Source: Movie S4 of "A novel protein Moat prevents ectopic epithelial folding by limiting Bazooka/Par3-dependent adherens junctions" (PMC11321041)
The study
The authors characterise a newly identified fly gene, moat, by comparing wild-type and mutant embryos. They ask how contractile myosin and adherens junctions are patterned across the ventral epithelium at gastrulation, which includes the ventral furrow region and, at its anterior end, the ectodermal anterior midgut (ectoAMG).

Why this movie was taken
It is one of a set comparing myosin between tissues and genotypes. From the text, this one is the wild-type ventral furrow region; the frames carry no genotype label. Live confocal imaging. Left panel: Sqh::Cherry (myosin II regulatory light chain). Middle: ECad::GFP (E-cadherin; bright puncta are spot adherens junctions, dim lines are cell membranes). Right: merge, ECad green, Sqh magenta. The clock (h:min:s) runs from 0 to 9 min over 19 frames, about 30 s apart. Scale bar 20 µm. The embryo's orientation is not labelled.

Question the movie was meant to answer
Where and when does myosin signal appear in this tissue, and what do cell outlines and the tissue surface do over the same period?

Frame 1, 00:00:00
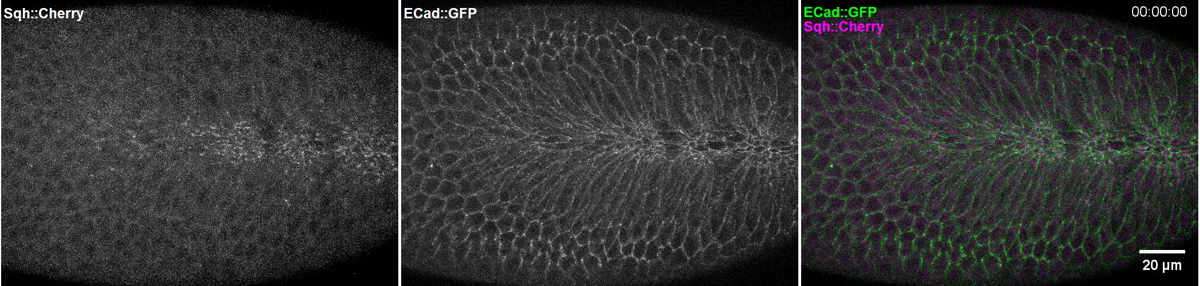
The ventral epithelium is a single sheet of tall cells whose apical surfaces face the viewer, joined by E-cadherin junctions that transmit pulling forces from cell to cell. In work on this tissue, Twist and Snail switch on Fog and T48 signalling in the presumptive mesoderm. This recruits RhoGEF2 and activates Rho1 and Rok, so myosin II assembles on a medial apical actin network, shrinks the cell apices, and helps fold the sheet inward. The movie asks how this contractile myosin and the junctions are arranged in presumed wild-type tissue, as a reference for moat mutants.

Contraction is already under way at clock zero, so its onset was missed. Sqh::Cherry forms short strands and clumps in a narrow midline band, several of them running along the furrow axis, while the flanks show mainly diffuse signal. E-cadherin outlines crowd into small apices at the midline, and the neighbouring cells are drawn out toward it, probably pulled passively because they show little apical myosin. Cells farther to the side remain polygonal. A few midline cells keep wide, E-cadherin-outlined apices with little myosin but ordinary cytoplasmic signal, so constriction is uneven from cell to cell and the surface has not yet visibly dipped. Toward one end of the field, myosin thins out and cells are less deformed, so contraction is less advanced or weaker there.

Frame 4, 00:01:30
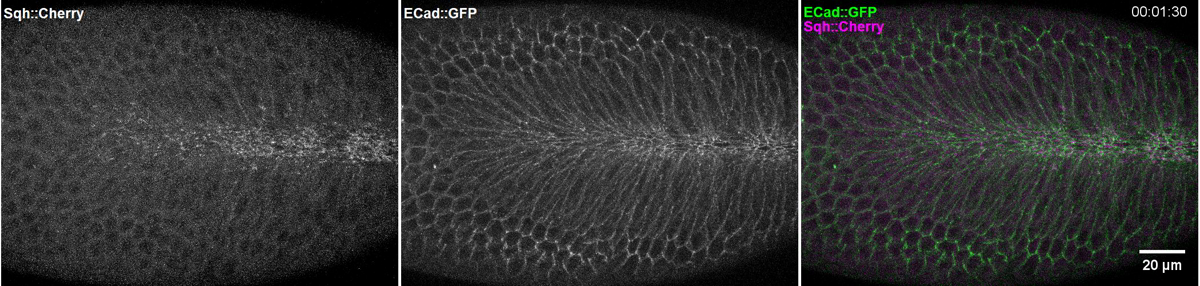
Midline cells keep shrinking their apices, and their myosin is consolidating into a more continuous contractile band. Over 90 s the patchy Sqh::Cherry clusters fill in along the furrow axis, and the band becomes narrower and sharper-edged, most clearly at its stronger end. Myosin is therefore probably being both recruited and concentrated as the apices beneath it contract. Its many axis-parallel strands fit tension running along the furrow, where in other work medial networks link across spot junctions into supracellular cables and the furrow's long, narrow shape orients the fibres (PMC5440693).

The wide midline apices outlined by E-cadherin have narrowed to thin slits, so the lagging cells are catching up with their constricted neighbours.

Flanking cells become straighter and more tightly aligned toward the midline while mostly still showing little apical myosin, supporting passive stretch. An exception is a faint transverse Sqh::Cherry strand on each flank, both at the same level along the axis, so one row of cells may already differ from the rest. At the weaker end, myosin strands are clearer and cells now fan in toward them, so contraction there was at least partly delayed.

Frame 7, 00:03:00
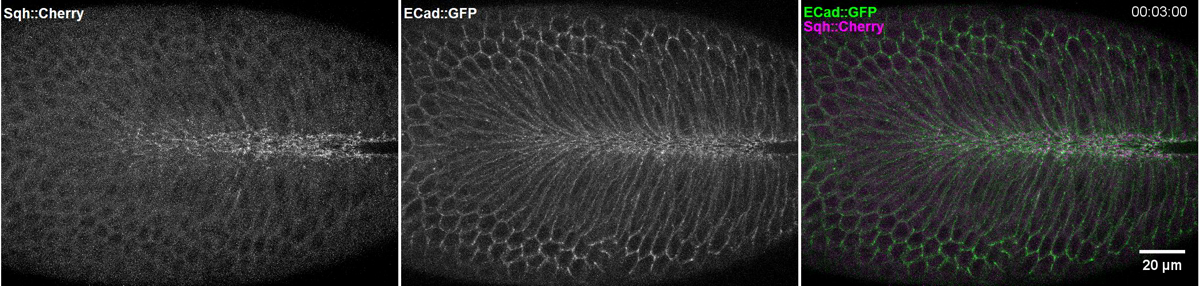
The midline tissue has begun to fold inward at the strongly contracting end. By 2:30 a short cleft, dark in both Sqh::Cherry and E-cadherin, opens at the edge of the field, and within 30 s its visible length roughly doubles toward the weaker end. It lacks even the diffuse cytoplasmic signal of the flanks and is bordered by myosin-rich apices, so the constricted midline surface has probably dropped below the imaged depth, rather than lost its myosin or torn. Folding starts where myosin was densest early, which fits apical tension building before the sheet buckles. Myosin need not set this order, however: in other work the furrow deepens first at mid-embryo and spreads toward both poles although myosin accumulates evenly along it (PMC9187723).

Elsewhere the band is still flat but narrower and more continuous, and myosin strands at the weaker end gather toward the midline. Flanking cells stretch further, in line with pulling through their junctions. The faint transverse strands persist along elongated borders on both sides, still facing each other across the band, so they mark a lasting feature of those cells, perhaps myosin recruited by tension or by cell identity.

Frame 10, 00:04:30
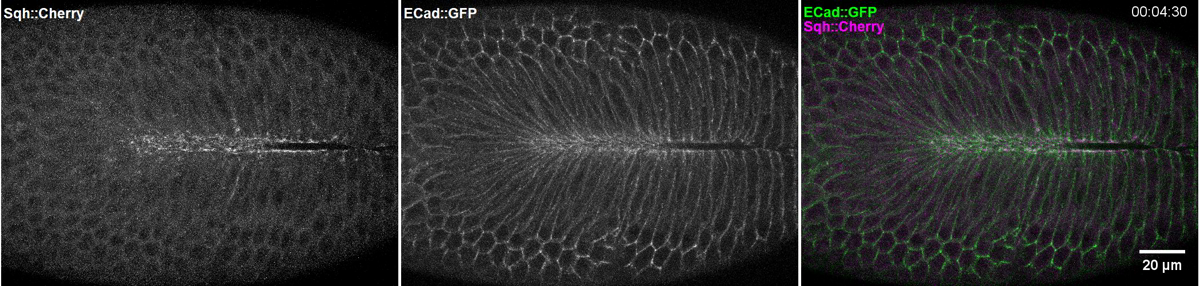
The furrow is now lengthening at one end while closing at the other. The infolding front advances about 36 µm toward the weaker end in 90 s, at a nearly even pace, as successive parts of the flat midline band sink below the imaged depth. Behind it, the lips come together, and by 4:30 the earliest-folded stretch is pinched to a thin seam.

Sqh::Cherry lines both lips of the open cleft as narrow strips, probably the outer constricted cells bending over the edge. Little myosin remains beside the seam, where elongated, myosin-poor flanking cells nearly meet. The contractile cells there have probably been carried inside, drawing their neighbours in behind them, though myosin loss in hidden cells cannot be excluded.

Ahead of the front, the band narrows further, and flanking cells still fan around its blunt, myosin-rich end. The transverse strands persist at nearly the same level on both flanks and strengthen on one of them, suggesting a localised row of cells rather than general tension-induced recruitment; their identity is unclear.

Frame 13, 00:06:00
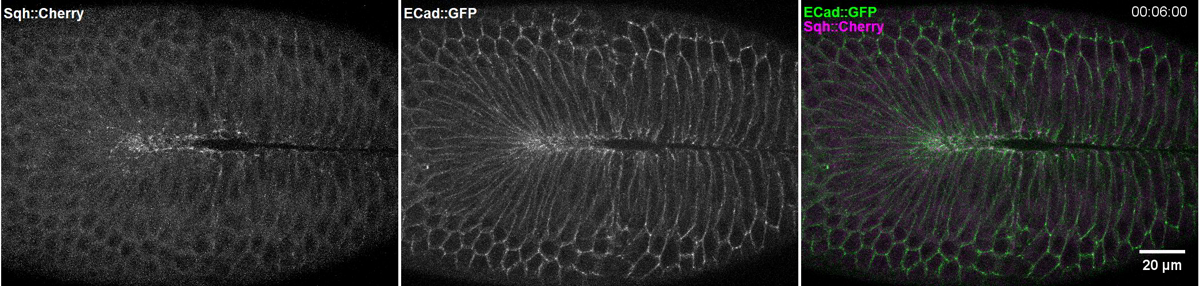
The infolding continues toward the weaker end, and the flat contractile band shortens from about 65 to 40 µm. The front advances about 34 µm in 90 s, keeping its earlier pace. The myosin-marked row of flank cells shifts roughly 5-8 µm the same way, so part of this advance is the tissue itself moving.

Behind the front, the lips lose their continuous myosin strips and come closer together. Myosin-poor flanking cells now border most of the narrow slit, supporting the idea that the constricted cells have been carried inside. Near the front, small arcs and spots of Sqh::Cherry persist on the lips, perhaps marking the last contractile apices rolling over the edge.

At the blunt end, the remaining myosin is a shorter patch with strands splaying outward, matching the radial pull on the surrounding cells.

The transverse strands persist as the front passes them, and E-cadherin outlines look disordered farther out at the same level. They might mark the forming cephalic furrow, whose initiating cells in other work carry planar-polarised myosin from gastrulation onset (PMC12527943). That would put anterior at the blunt end.

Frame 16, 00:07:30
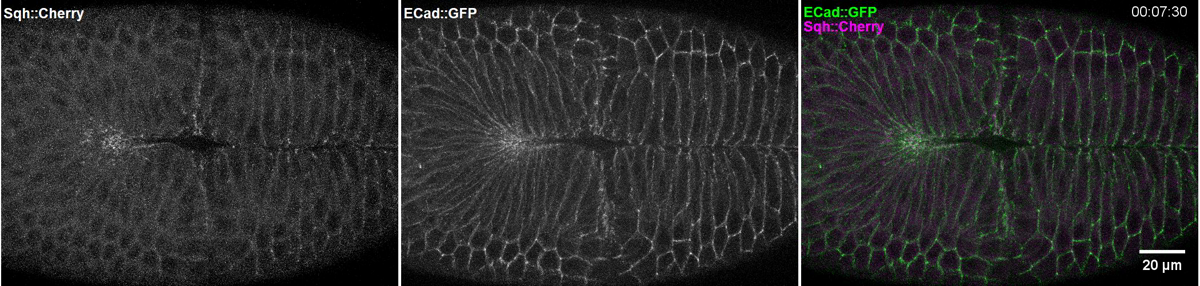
The transverse row is now behaving like a forming cephalic furrow, strengthening that identification and placing anterior at the blunt end. Its Sqh::Cherry strands sharpen by 7:00 into a nearly continuous line on both flanks, while E-cadherin outlines there crowd into a narrow strip that looks broader and more disordered by 7:30. At one lateral margin a dark strip in line with the row is clearest at 7:00-7:30, probably a shallow groove as those cells shorten and dip. The ventral cleft stays widest where it meets this row, with its lips angled toward it, perhaps because transverse tension or bending resists closure.

Behind the row, the lips meet in a seam dotted with myosin. Flanking cells there gain faint Sqh::Cherry along their transverse borders, either tension-induced or early planar-polarised myosin, as known in ectoderm around germband extension.

Anteriorly, the cleft front slows, advancing about 22 µm. The remaining myosin compacts into a rounded focus that moves about 10 µm forward at the centre of the radiating cells, while its total signal falls by about a third, so part of the patch has probably already been drawn in. The focus is either the last, anterior end of the furrow or ectoAMG, contracting toward a point rather than a line.

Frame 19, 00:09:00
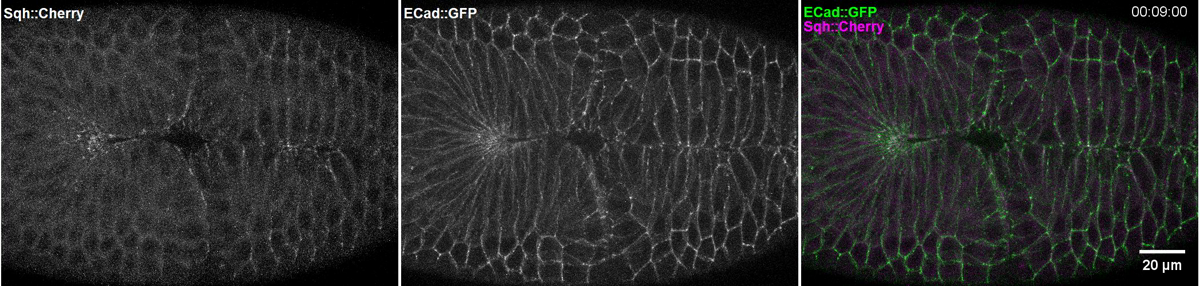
The ventral furrow is sealing while its anterior end is slowly drawn into the cleft. The cleft front gains about 15 µm, but the myosin focus itself moves about 9 µm forward and the pit at the transverse row about 6 µm, so much of the advance is tissue movement and the front gains only about 5 µm on the focus. The focus is shrinking and fading: its Sqh::Cherry excess falls by more than a third and its crowded E-cadherin weakens slightly, while the surrounding tissue keeps its brightness. Its trailing cells are probably sinking out of the imaged depth or losing myosin. Cells still radiate from what remains, so it is probably still under tension, but no pit has opened at its centre, and the movie does not show whether it is the furrow's end or ectoAMG.

Between the focus and the pit the lips draw together, leaving a short anterior slit and a rounded pit. The presumed cephalic furrow row bends forward near the midline while its lateral parts lag, as if its medial cells are being carried anteriorly.

Posteriorly, the seam's dark slit has largely closed and E-cadherin-outlined flank cells meet across it. Some become broader and less parallel, with myosin on seam spots and curved borders. This may reflect release from furrow pull or the first cell rearrangements, but no neighbour exchange is resolved.

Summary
The ventral epithelium folds because midline cells contract their apices with myosin II and pull on their neighbours through E-cadherin junctions; in other work, Twist, Snail and Rho1 signalling drive this. At 0:00 contraction is already under way, with patchy Sqh::Cherry over small midline apices and stretched, myosin-poor flanking cells. By 3:00 the patches have joined into a narrow, nearly continuous band that also reaches farther anteriorly. A cleft opens by 2:30 at the posterior edge of the field, where myosin was dense early. Its front then travels anteriorly at an even pace, about 36 µm between 3:00 and 4:30, slowing after 6:00, while the lips close behind it. Myosin leaves the surface as the seam forms, probably carried inside with the contractile cells. A transverse row of myosin-marked flank cells, faintly visible by 1:30, sharpens by 7:00 into what is probably the cephalic furrow, and the remaining anterior myosin is a rounded focus. At 9:00 flanking cells meet across the posterior seam; the focus is still at the surface but smaller and dimmer.

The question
The movie answers this partly. Myosin appears mainly on midline apices: patchy at 0:00, a continuous band at 3:00, on the cleft lips at 4:30, and chiefly in a fading anterior focus at 7:30 and 9:00. It is weaker on flank borders, where one row has it early and posterior cells gain it later. Midline outlines shrink and crowd, flank outlines stretch toward them, and the surface folds from posterior to anterior before closing into a seam. Myosin's onset precedes the movie, and invaginated cells lie below the imaged depth, so their later myosin is unknown. Spot junctions are too crowded at the midline to follow individually. Anterior is inferred, but a labelled wild-type companion movie that includes the tapered pole shows the same order of focus and transverse row. Whether the focus is ectoAMG or the furrow's anterior end remains open, and one embryo without a mutant cannot show what moat does.

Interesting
First, infolding travels as a front instead of occurring at once along the field. Other work reports such propagation toward the poles although myosin accumulates evenly along the furrow, and explains it by surface tension on a curved embryo (PMC9187723). Here myosin was denser posteriorly at first, so timing could contribute too. I am fairly sure of the front, though embryo curvature could exaggerate it at a fixed depth. Light-sheet imaging, with local optogenetic Rho1 inhibition ahead of the front, would test this.

Second, the ventral cleft stays open as a pit where the transverse row meets it, even after the tissue posterior to it has sealed. Two folds may compete mechanically there. The pit is clear; the cause is a guess. Imaging *eve* or *btd* mutants, in which the cephalic furrow's initiating cells fail to shorten normally (PMC12527948), would show whether it still forms.

Third, as the seam closes, flanking cells behind the row gain myosin on transverse borders and some broaden. This could be a tension response or early planar-polarised myosin. I am moderately sure of the gain but not its cause. In *twist* mutants, which lack mesoderm invagination, germband myosin polarity is not significantly changed overall (PMC11081494), which favours patterning over furrow pull. Laser ablation beside the seam would test whether the same holds for these most ventral cells.

